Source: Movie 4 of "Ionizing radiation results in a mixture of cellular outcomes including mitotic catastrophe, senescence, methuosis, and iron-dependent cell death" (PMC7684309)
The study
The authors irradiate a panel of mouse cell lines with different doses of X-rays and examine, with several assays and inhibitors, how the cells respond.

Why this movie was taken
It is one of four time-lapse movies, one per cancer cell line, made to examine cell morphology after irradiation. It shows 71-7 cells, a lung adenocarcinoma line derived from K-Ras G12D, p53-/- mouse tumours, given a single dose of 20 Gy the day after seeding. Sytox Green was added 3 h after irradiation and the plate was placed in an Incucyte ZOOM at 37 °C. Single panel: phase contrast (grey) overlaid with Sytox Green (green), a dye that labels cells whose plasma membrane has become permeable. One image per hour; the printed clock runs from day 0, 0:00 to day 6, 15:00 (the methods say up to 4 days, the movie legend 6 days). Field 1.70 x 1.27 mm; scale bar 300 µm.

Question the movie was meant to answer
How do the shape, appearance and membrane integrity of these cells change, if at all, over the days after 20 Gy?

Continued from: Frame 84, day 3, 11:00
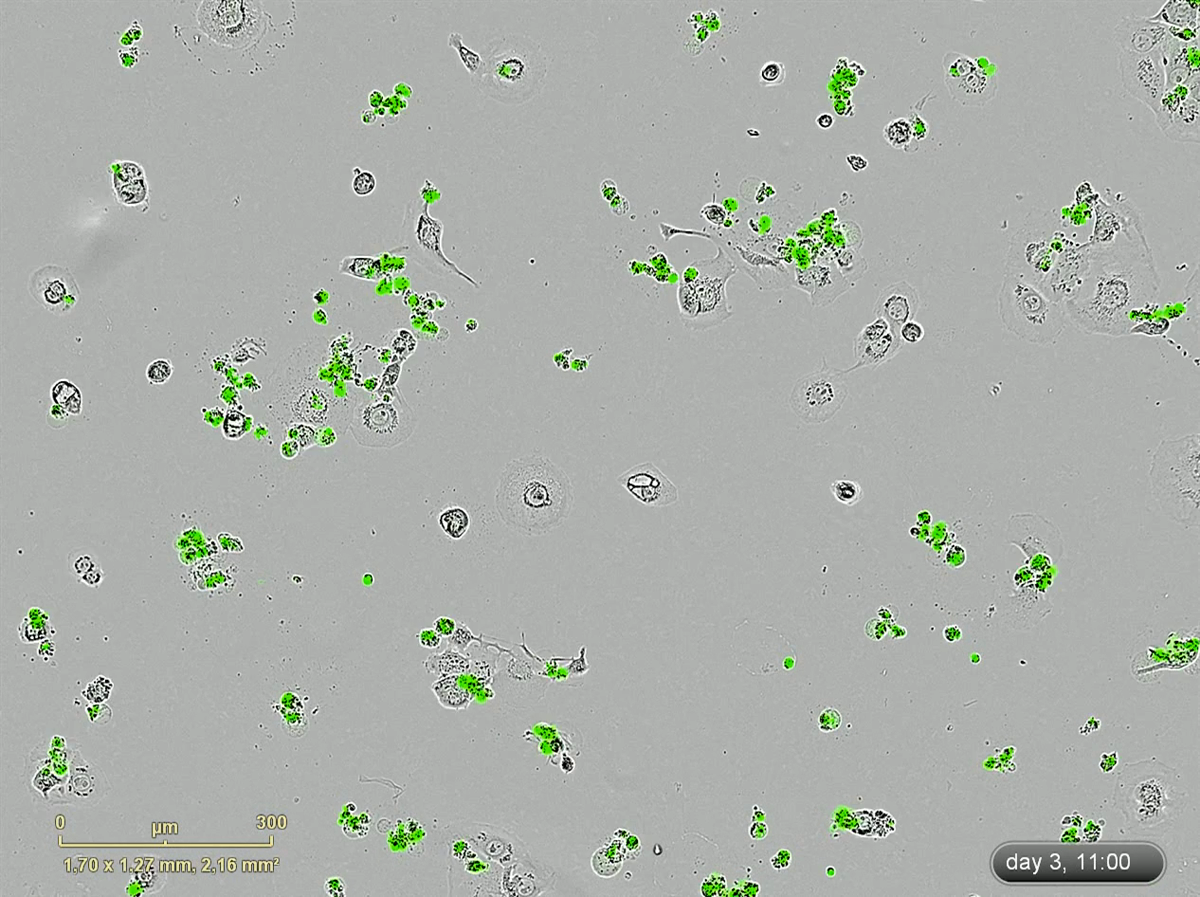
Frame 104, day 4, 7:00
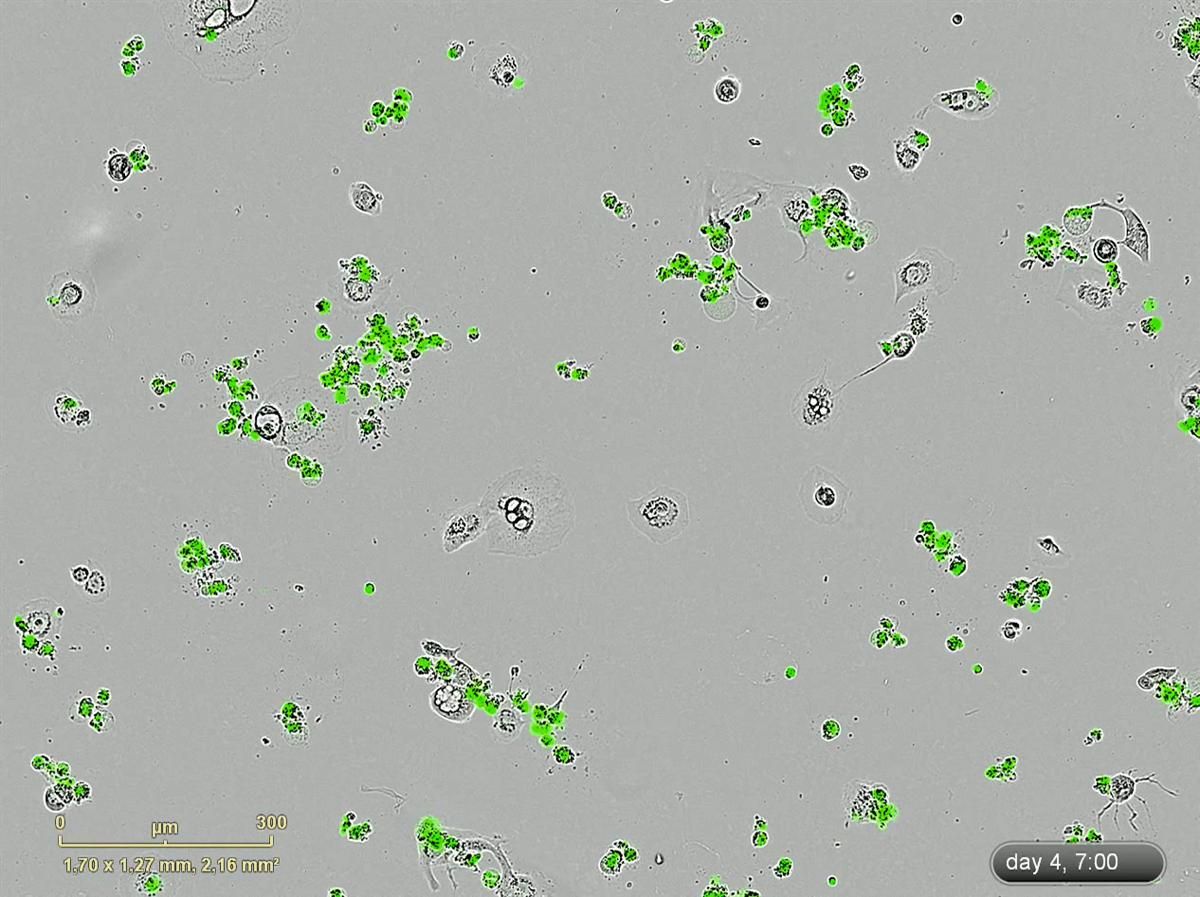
Attrition continues, and most remaining island cells are dying individually. At the right margin of the left island, a broad cell with one large nucleus contracts by 14:00 and breaks into dark blebs by 15:00; its chain of neighbours rounds up and follows by 21:00. Strong Sytox signal appears there only later. In the upper-right island, a broad cell withdraws its edges and stays compact for about half a day before Sytox-positive bodies and a clear balloon replace it. Apoptosis with secondary necrosis still fits, with a variable delay before membrane failure. Near the lower-right corner, a broad cell retracts into a compact body with branched processes, apparently excluding dye for ten hours.

Isolated survivors instead adapt or enlarge. The central cell widens to about 130 µm while filling with clear vacuoles. Its rounded left neighbour respreads by 13:00 and later touches it, but its single nucleus is gone: granules scatter through it, and by 23:00 two rounded compartments sit side by side, so it probably slipped out of mitosis without a clean division. The right neighbour's vacuoles fluctuate and largely vanish as it survives. No Sytox-positive corpse is seen entering the vacuolating cells, so I now favour fluid uptake or swollen endolysosomes over engulfment. Vacuolation looks like reversible stress, not a commitment to death.

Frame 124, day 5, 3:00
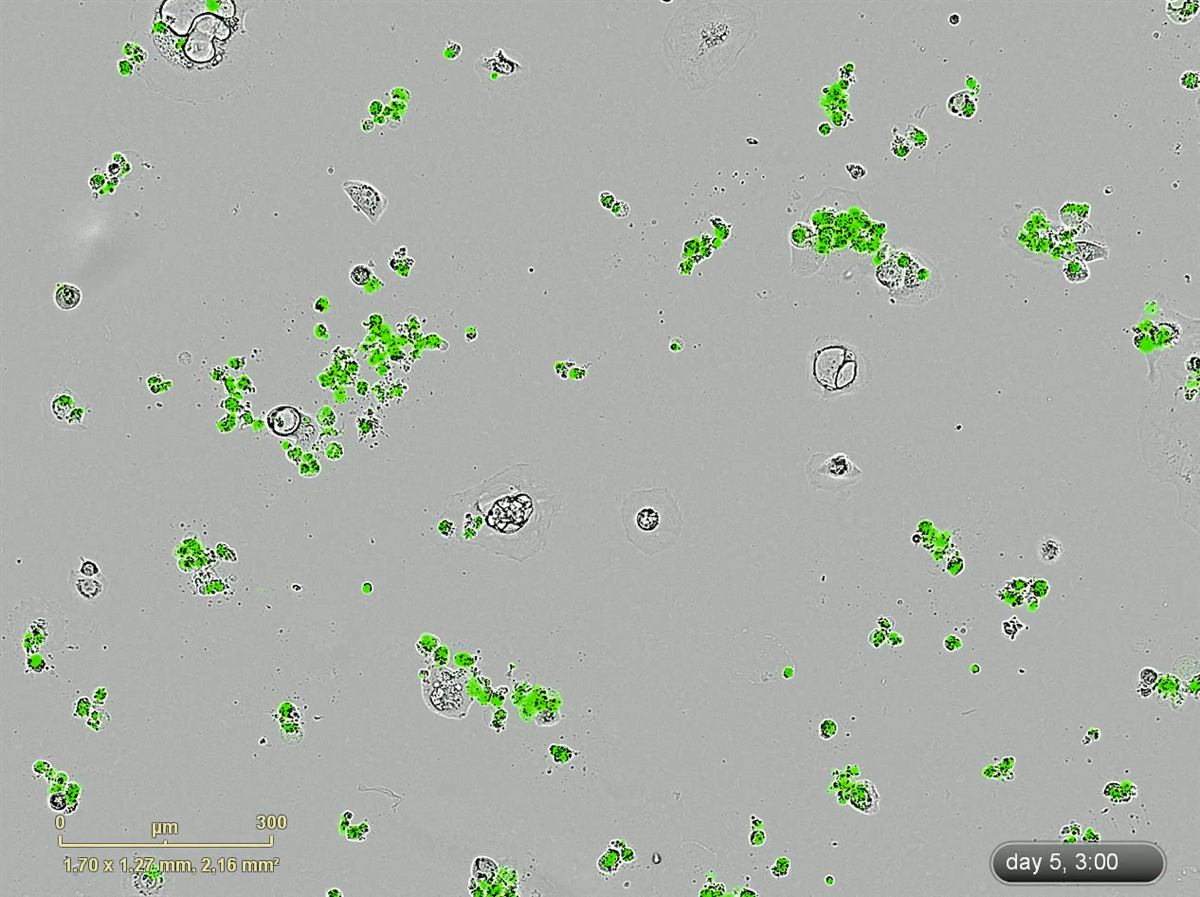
The few survivors now diverge, most visibly in how they handle internal fluid. In the isolated vacuolated cell between the two right-hand islands, many small vacuoles enlarge and merge stepwise into two huge ones, the larger about 45 by 60 µm, while it still excludes Sytox. A giant cell at the upper left carries vacuoles at least as large. This implies fusion and swelling of endolysosomes or macropinosomes. In other cells, overactive Ras can drive such vacuolation of macropinosomes to lethal methuosis [PMC4329815], but no rupture is seen here. The central cell instead ends with many smaller vacuoles, so the process remains variable.

Death continues: the central cell's left neighbour, which had left mitosis with two compartments, and the branched cell near the lower-right corner become Sytox-positive fragments. Rounding is not always terminal, however, since a round cell near the top flattens within a few hours and reaches about 130 µm.

A broad cell meets a dying neighbour, then carries Sytox-positive bodies for at least 13 hours as it crawls to the upper-right island, rounding up and respreading on the way. Engulfment is therefore plausible again, although surface adhesion would look similar. Corpses on that island also gather above a thin, spread survivor.

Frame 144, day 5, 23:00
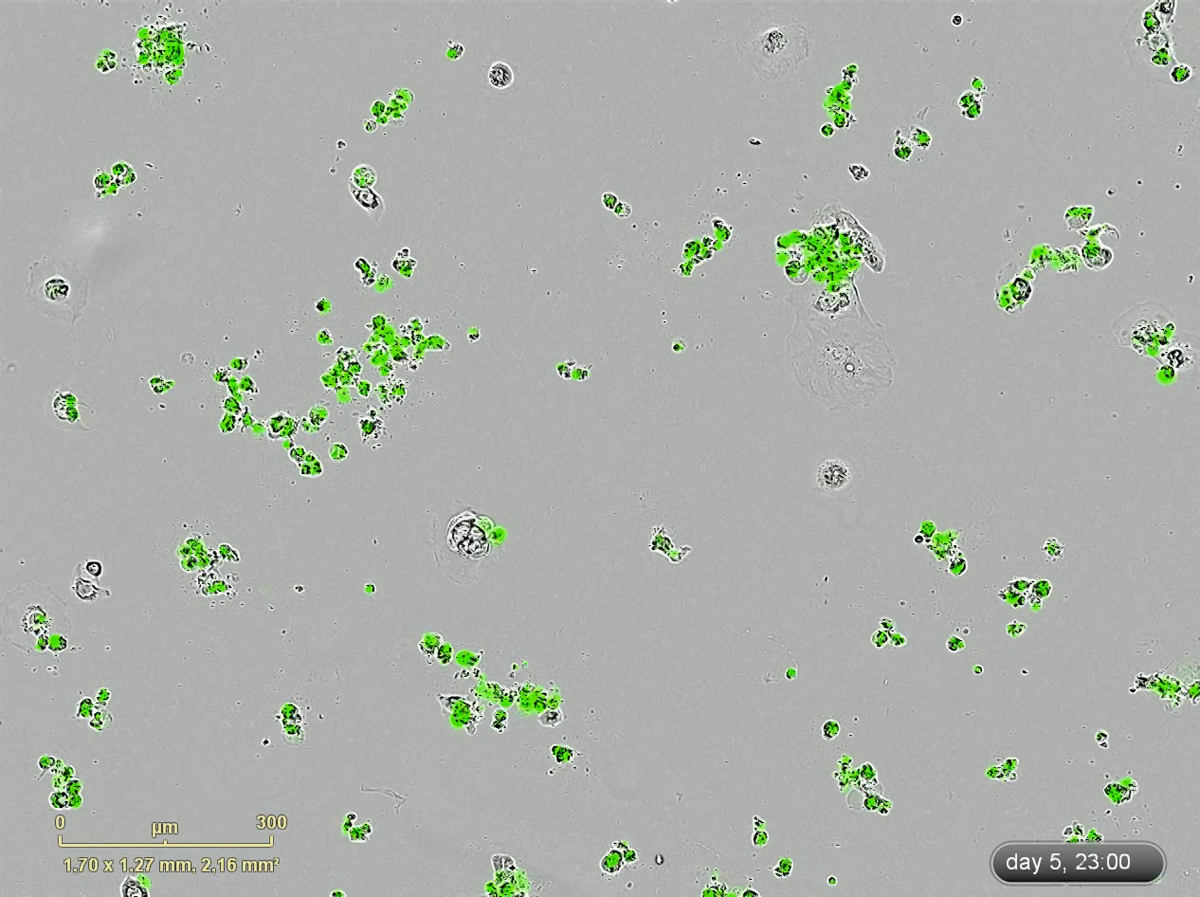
The most swollen vacuoles prove reversible, and abruptly so. The isolated cell between the two right-hand islands still holds both giant vacuoles at 5:00; by 6:00 they are gone, leaving one small remnant and scattered dots. It flattens to about 150 µm without taking up Sytox and later touches survivors from the upper-right island. Loss of so much fluid within an hour suggests that the vacuoles opened to the outside or collapsed, rather than shrinking gradually, so methuosis looks unlikely for this cell.

Vacuolation does not protect cells, however. The huge vacuolated cell at upper left breaks into dark fragments over the same hour, and strong Sytox signal spreads through them by about 10:00. Methuosis is a candidate here, since the cell was filled with giant vacuoles until it died, although fragmentation before strong permeability also suits apoptosis. The central cell's right neighbour, whose vacuoles had earlier receded, rounds by 16:00, is in dark fragments by 17:00 and turns Sytox-positive by 21:00, again fitting apoptosis then secondary necrosis. The central cell itself merges its vacuoles into fewer, larger ones and draws in its edges, with Sytox-positive corpses shifting across it. The corpses blur while over the cell, so they look carried on its surface rather than digested.

Rounding remains ambiguous: the cell below the emptied one shrinks to a small ball by 13:00, then partly respreads. Few viable cells remain, and I see no sign of regrowth.

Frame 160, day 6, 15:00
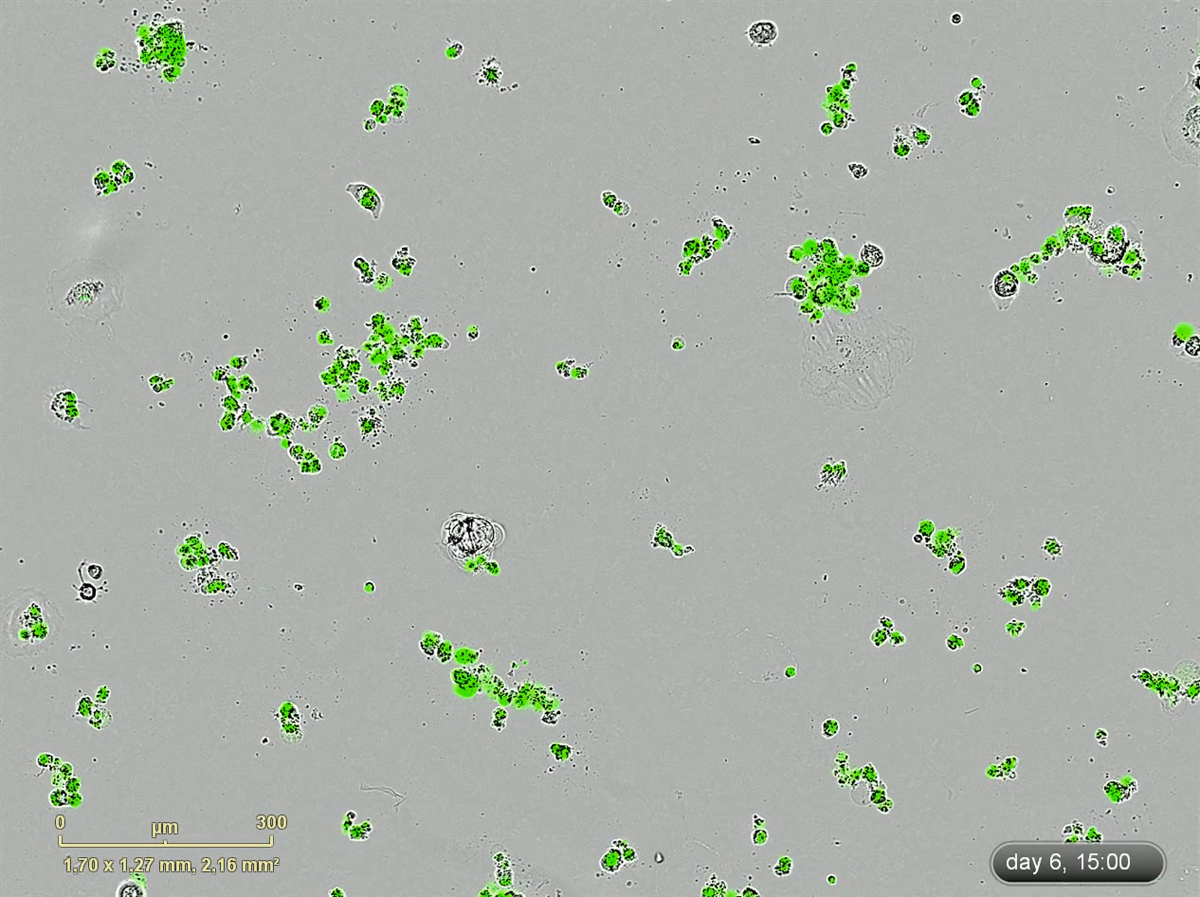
By the sixth day the culture is mostly corpses, and the few surviving cells are still being lost. The cell below the emptied one, which had partly respread, breaks into dark fragments by 3:00 and carries Sytox signal by 7:00. The round cell near the top left of centre fragments by 9:00 and is Sytox-positive by the end. Both repeat blebbing before permeability, again supporting apoptosis then secondary necrosis, although caspase activity was not imaged.

Survivors still adhere and crawl. The emptied cell stays about 150 µm wide, showing line-like ridges that are probably stress fibres. A broad cell at far right crawls to the neighbouring chain with Sytox-positive bodies, then rounds up, while another broad, thin cell moves in at the right edge. A thin cell near the top retracts from 11:00 and is round by 13:00, its fate unresolved. The central cell also loses its spread edge by about 9:00; its vacuoles bulge at its rim, but it excludes dye.

A spindle cell left of centre has a Sytox-positive body that overlies it, slides off to its tip for hours and returns, so that corpse is attached to its surface rather than engulfed.

No regrowth appears: 20 Gy leads to delayed, asynchronous death after enlargement and failed mitosis, with a few very large, probably non-dividing survivors.

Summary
Lacking p53, these K-Ras-driven cells cannot use p53-dependent G1 arrest; after 20 Gy they grow, enter mitosis late, fail it, and die over days. During day 0, cells attached and flattened into islands with few deaths, and one giant cell rounded up and respread with a broken nucleus. Through day 1 many more cells did the same: they rounded with condensed nuclear signal, cleaved unevenly or not at all, and flattened with scattered small nuclei. This is mitotic catastrophe, as irradiated p53-mutant mouse fibroblasts also show [PMC1479380]. Deaths began late on day 1, spread across islands and isolated cells by day 2, 15:00, and outpaced any replacement by day 3, 11:00. Several followed such a mitosis, by hours to about a day. Dying cells typically contracted, broke into dark blebs and became strongly permeable one to several hours later, which fits apoptosis ending in secondary necrosis. Survivors enlarged to 85 to 150 µm, and several filled with vacuoles on days 3 to 5. Some vacuoles emptied, while other vacuolated cells died. By day 6, 15:00, Sytox-positive corpses dominated, a few large cells remained, and no regrowth was visible.

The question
The cells first spread and enlarge with membranes intact, then pass through abnormal mitoses, then bleb, fragment and become permeable one by one. Day 1, 9:00 to 14:00 shows rounding and respreading with broken nuclei; day 2, 15:00 widespread fragmentation beside enlarged survivors; day 5, 3:00 vacuolated giants; day 6, 15:00 mostly corpses. The movie answers the descriptive question clearly. It only partly explains it: without an unirradiated control, radiation's share of the spreading, vacuolation and death is inferred. Caspases, chromosomes and DNA content were not imaged, so apoptosis and re-replication remain interpretations; failed mitosis rests on hourly shape and on weak Sytox signal in intact nuclei. That signal fades from day 1 with the background, and it prevents simple early counting of permeable cells.

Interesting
Failed mitosis precedes death by very different intervals. The first giant cell died about 20 hours after respreading, a cell between the islands within about ten. Damage load, the number of nuclear fragments or cell cycle stage at irradiation could set the delay. I am confident of the sequence in the cells followed, unsure how many deaths it covers; in other p53-deficient lines many multinucleated giants survive lower doses [PMC5343895]. Tracking histone, FUCCI and caspase reporters from before irradiation would test it.

Giant vacuoles can vanish within an hour. A cell between the right-hand islands lost two early on day 5, then flattened to about 150 µm, while a vacuolated giant at upper left died in the same hour. Macropinosome or endolysosome swelling could explain both, with discharge rescuing one and methuosis possibly killing the other. I am confident of the loss, not the mechanism. Dextran uptake, LAMP1 and Rab7 reporters, and PIKfyve or macropinocytosis inhibitors would test it.

Living cells carry Sytox-positive bodies for hours, as at the left edge on day 6. Surface adhesion is likelier where I can judge: one body slid off a spindle cell and back, and others shifted, blurred, over the central cell. Engulfment elsewhere is not excluded. Confocal sections, pH-sensitive corpse labels and phagocytosis inhibitors would separate them.

